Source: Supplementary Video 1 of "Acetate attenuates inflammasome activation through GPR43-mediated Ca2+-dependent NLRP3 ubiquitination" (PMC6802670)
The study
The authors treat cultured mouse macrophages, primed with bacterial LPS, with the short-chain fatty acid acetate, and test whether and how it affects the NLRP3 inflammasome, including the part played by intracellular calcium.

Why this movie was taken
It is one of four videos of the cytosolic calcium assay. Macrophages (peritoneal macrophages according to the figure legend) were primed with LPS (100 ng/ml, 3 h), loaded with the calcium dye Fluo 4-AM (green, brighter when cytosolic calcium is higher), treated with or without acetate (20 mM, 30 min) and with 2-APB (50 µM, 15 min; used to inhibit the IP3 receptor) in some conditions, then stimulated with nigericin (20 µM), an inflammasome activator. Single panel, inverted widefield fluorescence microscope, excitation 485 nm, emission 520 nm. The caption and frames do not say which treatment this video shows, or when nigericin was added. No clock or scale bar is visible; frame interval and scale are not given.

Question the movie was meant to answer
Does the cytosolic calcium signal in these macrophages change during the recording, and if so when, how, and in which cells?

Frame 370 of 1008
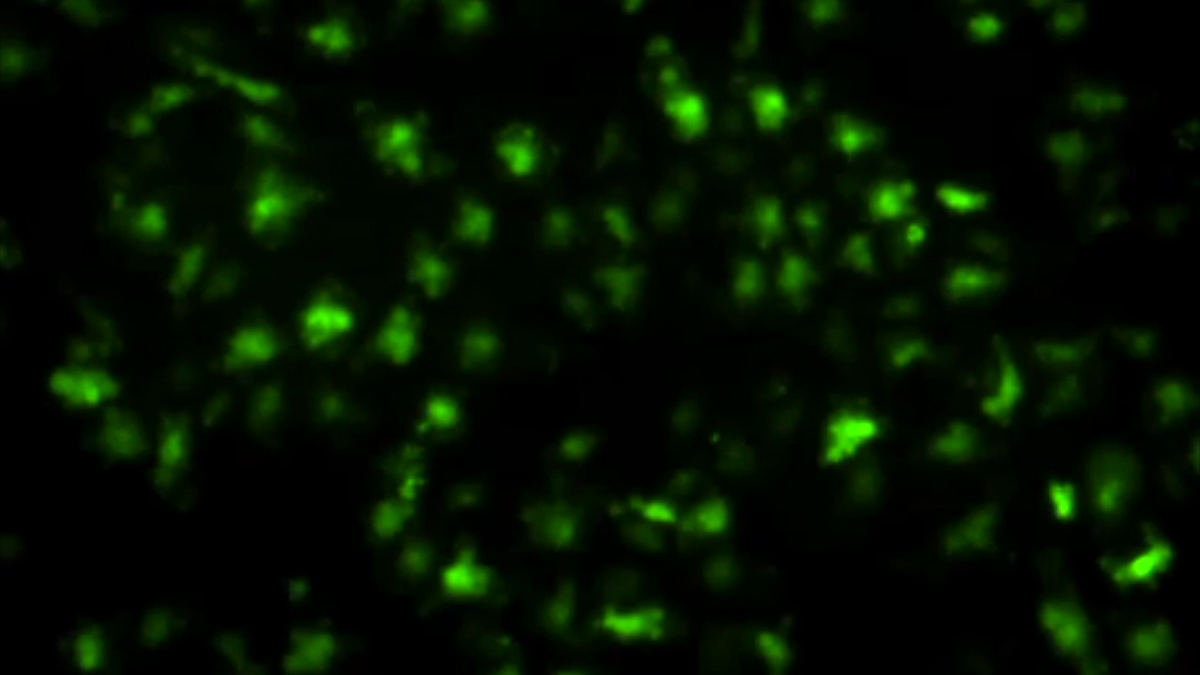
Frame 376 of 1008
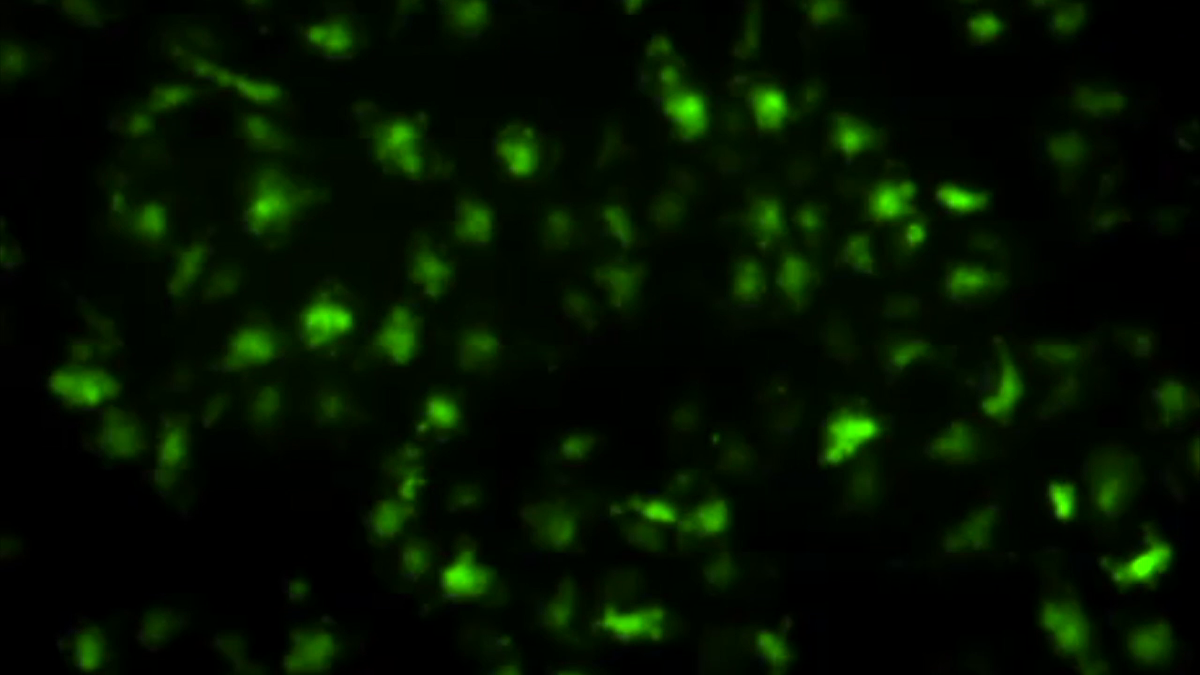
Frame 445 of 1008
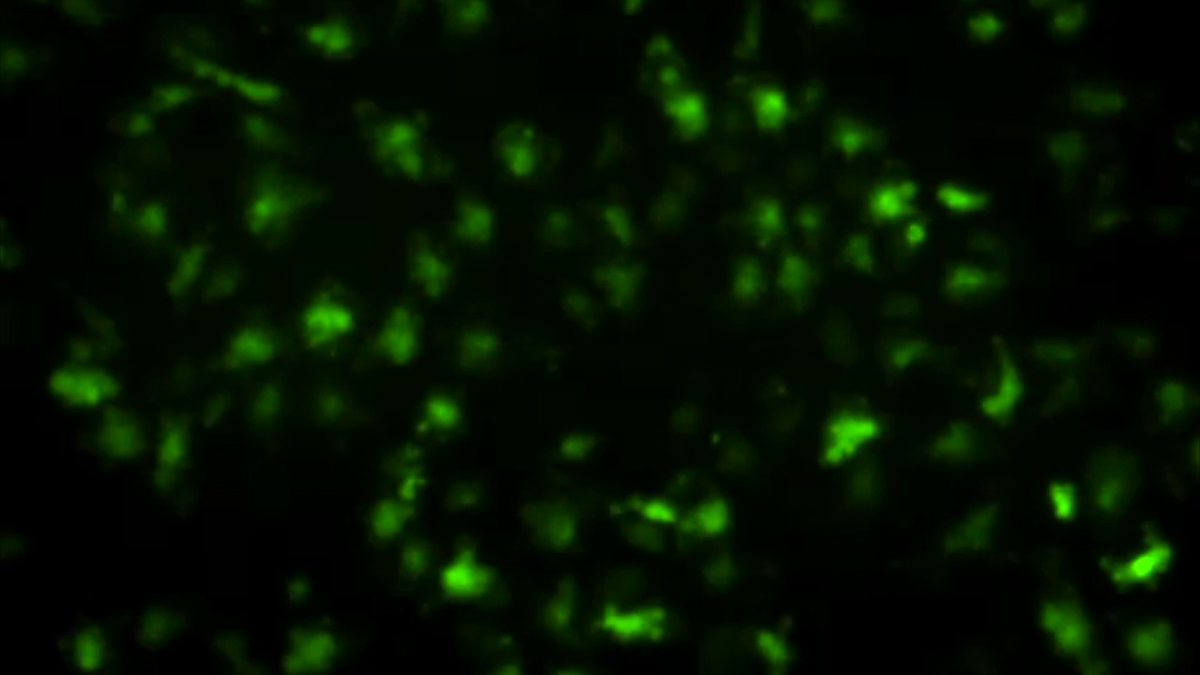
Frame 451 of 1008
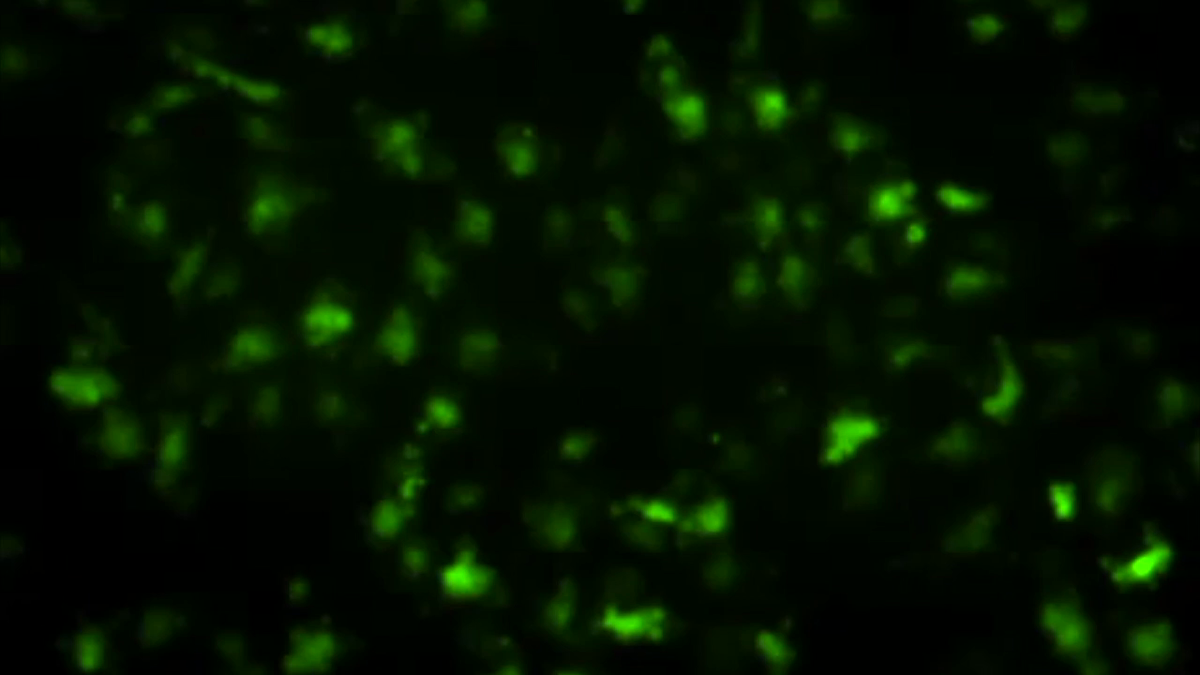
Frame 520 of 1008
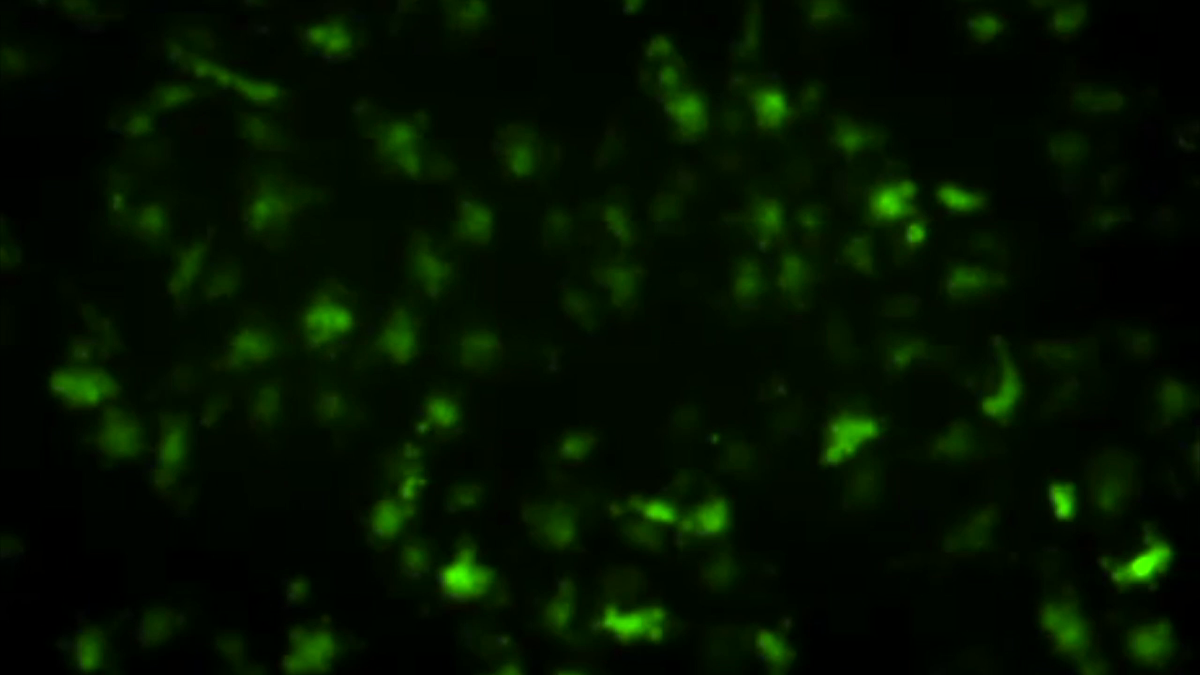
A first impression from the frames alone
Most cells fall below their own resting Fluo-4 signal while the surround brightens, without visible rupture. Seen: after the rise, most cells fade gradually and unevenly to well under their pre-nigericin level, a haze builds between them, outlines persist, and a minority stays bright. Known: calcium pumps should stop near resting calcium, whereas dye that reaches calcium-rich medium stays fluorescent; gasdermin pores and organic-anion transporters can both pass small dyes. Inference: the late trace is mainly dye release, so the assay may be an accidental readout of membrane permeability or export. My earlier notes on the companion recordings report fading with haze in the LPS-only and acetate plus 2-APB fields but much less with LPS plus 2-APB; those are single fields and are not shown here.

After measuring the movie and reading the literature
Calcium dye appears to escape nigericin-treated macrophages
After nigericin, 87 of 95 measured macrophages ended dimmer than they began while the fluid around them lit up, which suggests that the calcium dye itself is escaping and that the falling part of this trace is probably not just calcium returning to normal.

What cannot be tested here comes first. There is no calcium-insensitive dye, impermeant DNA dye, probenecid, gasdermin-deficient cell or raw camera file. The fading and the haze are seen; dye release, and its route, are inferred.

Macrophages given nigericin after LPS and acetate brighten about 1.8-fold and then fade. With local surround subtracted, 87 of 95 cells end below their own starting signal and 68 below half of it; 8 do not fall below. Meanwhile the cell-free area rises from 0.4 to 12.4 grey levels. Calcium pumping should stop near the resting level, and bleaching does not light the medium. A gain change cannot move cells and surround in opposite directions.

The companion movies sharpen this. LPS alone (31 of 52 cells below baseline) and acetate plus 2-APB (77 of 83) show the same pairing. LPS plus 2-APB does not: 13 of 87 cells fall below baseline and the surround barely leaves zero. Restricting the count to unsaturated cells does not change this. High Fluo-4 signal therefore does not by itself create a field-wide haze.

Several measurements weigh against a simple account. The whole-field mean looks conserved in the main movie, but the darkest background also climbs to 8. If that is an offset, total light falls from 16.9 to 9.3 and the remaining haze peaks at frame 601 and then declines. Light conservation is therefore not evidence. Local haze does not track local cell loss in this movie, and haze follows distance from the centre more than crowding. In acetate plus 2-APB total light falls by about a third. The apparent steps near frames 377 and 451 are compression refreshes, so abrupt rupture cannot be excluded, and cell edges are bleb-like by frame 271.

I still judge dye release after permeabilisation most likely, about 80%, with pyroptotic pores or lysis as the likely route, about 60%. Stimulated anion export remains open.

The paper plots the fall: in Fig. 4F three curves end below their starting values and the 2-APB curve does not. The text passages read treat it as cytosolic calcium and do not mention leak or haze. The LDH control uses ATP, not nigericin.

The phenomenon is of a known kind: gasdermin D activation gives a calcium rise, then leakage and lysis (PMC8748731), and pyroptotic macrophages lose cytosolic fluorophores (PMC5682879). What remains is the treatment pattern: acetate without protection from dye loss, 2-APB alone nearly abolishing it. With one field per condition, that is a lead. A calcium-insensitive dye beside Fluo-4, with an impermeant DNA dye, would test it.

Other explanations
Calcium clearance alone (about 5%): explains a return to baseline, not 0.31x with rising surround. Photobleaching alone (about 5%): does not brighten the surround; Video 4 cells stay about 2.4x over more frames and median pre-nigericin signal in main is flat to frame 81, but exposure and frame interval are unknown. Offset, gain or scatter (about 10%): a uniform offset could account for up to 8 of the 12 haze levels in main but not for falling surround-subtracted cells; gain cannot move cells and surround oppositely; scatter should fall as cells dim. In Video 4 the ring rose around 31 of 87 cells, 28 of them still bright, so some halo from bright cells exists. Organic-anion export as main route (about 15%): known for related dyes (established knowledge, not found in my searches); untested without probenecid; 2-APB alone might block it but acetate+2-APB still loses signal. Extracellular Fluo-4 AM cleaved by released esterase: possible minor contribution. Acidification or volume change: dims cells without haze. Defocus: blur at frames 127-143 is transient.

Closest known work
Nearest, PMC8748731 (opened): optogenetic gasdermin D pores give calcium flares, saturation, then a 'leakage' phase, with calcium efflux and lysis, asynchronous among cells. Same: rise then loss. Differs: HeLa with a membrane-targeted genetic sensor, no extracellular dye haze, acetate or 2-APB. PMC5682879 (opened): pyroptotic mouse macrophages lose GFP/tdTomato from 4-5 min after Sytox entry, also with lysis suppressed by glycine. Differs: NLRC4 trigger, proteins rather than a calcium dye. PMC5399176 (opened): Fluo-4 with ATP in LPS-primed J774, no dye leak in passages read. PMC13345548 (opened): nigericin, calcium and gasdermin damage, no indicator leak found. PMC11746122 (opened in part): Fluo-4, LPS-primed human macrophages, no leak in passages read. PMC12501301: not opened. Left as new: only the treatment pattern across four single fields.

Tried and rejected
First segmentation was contaminated by title text; redone from frame 1 with text masked. Light conservation as evidence: withdrawn after floor subtraction. Haze matched to local cell loss: not significant in main or acetate+2-APB, significant in LPS-only (rho 0.62, p=0.001) and nearly haze-free LPS+2-APB (0.52, p=0.01), so not used. Ring rise per cell: positive around all 95 main cells, so not discriminating. Abrupt per-cell loss: largest 80-90 frame step is a median 28% of the decline, but encoding prevents a test. No printed description of nigericin-evoked Fluo-4 loss into medium found in eight searches, which covered old dye-export papers poorly.

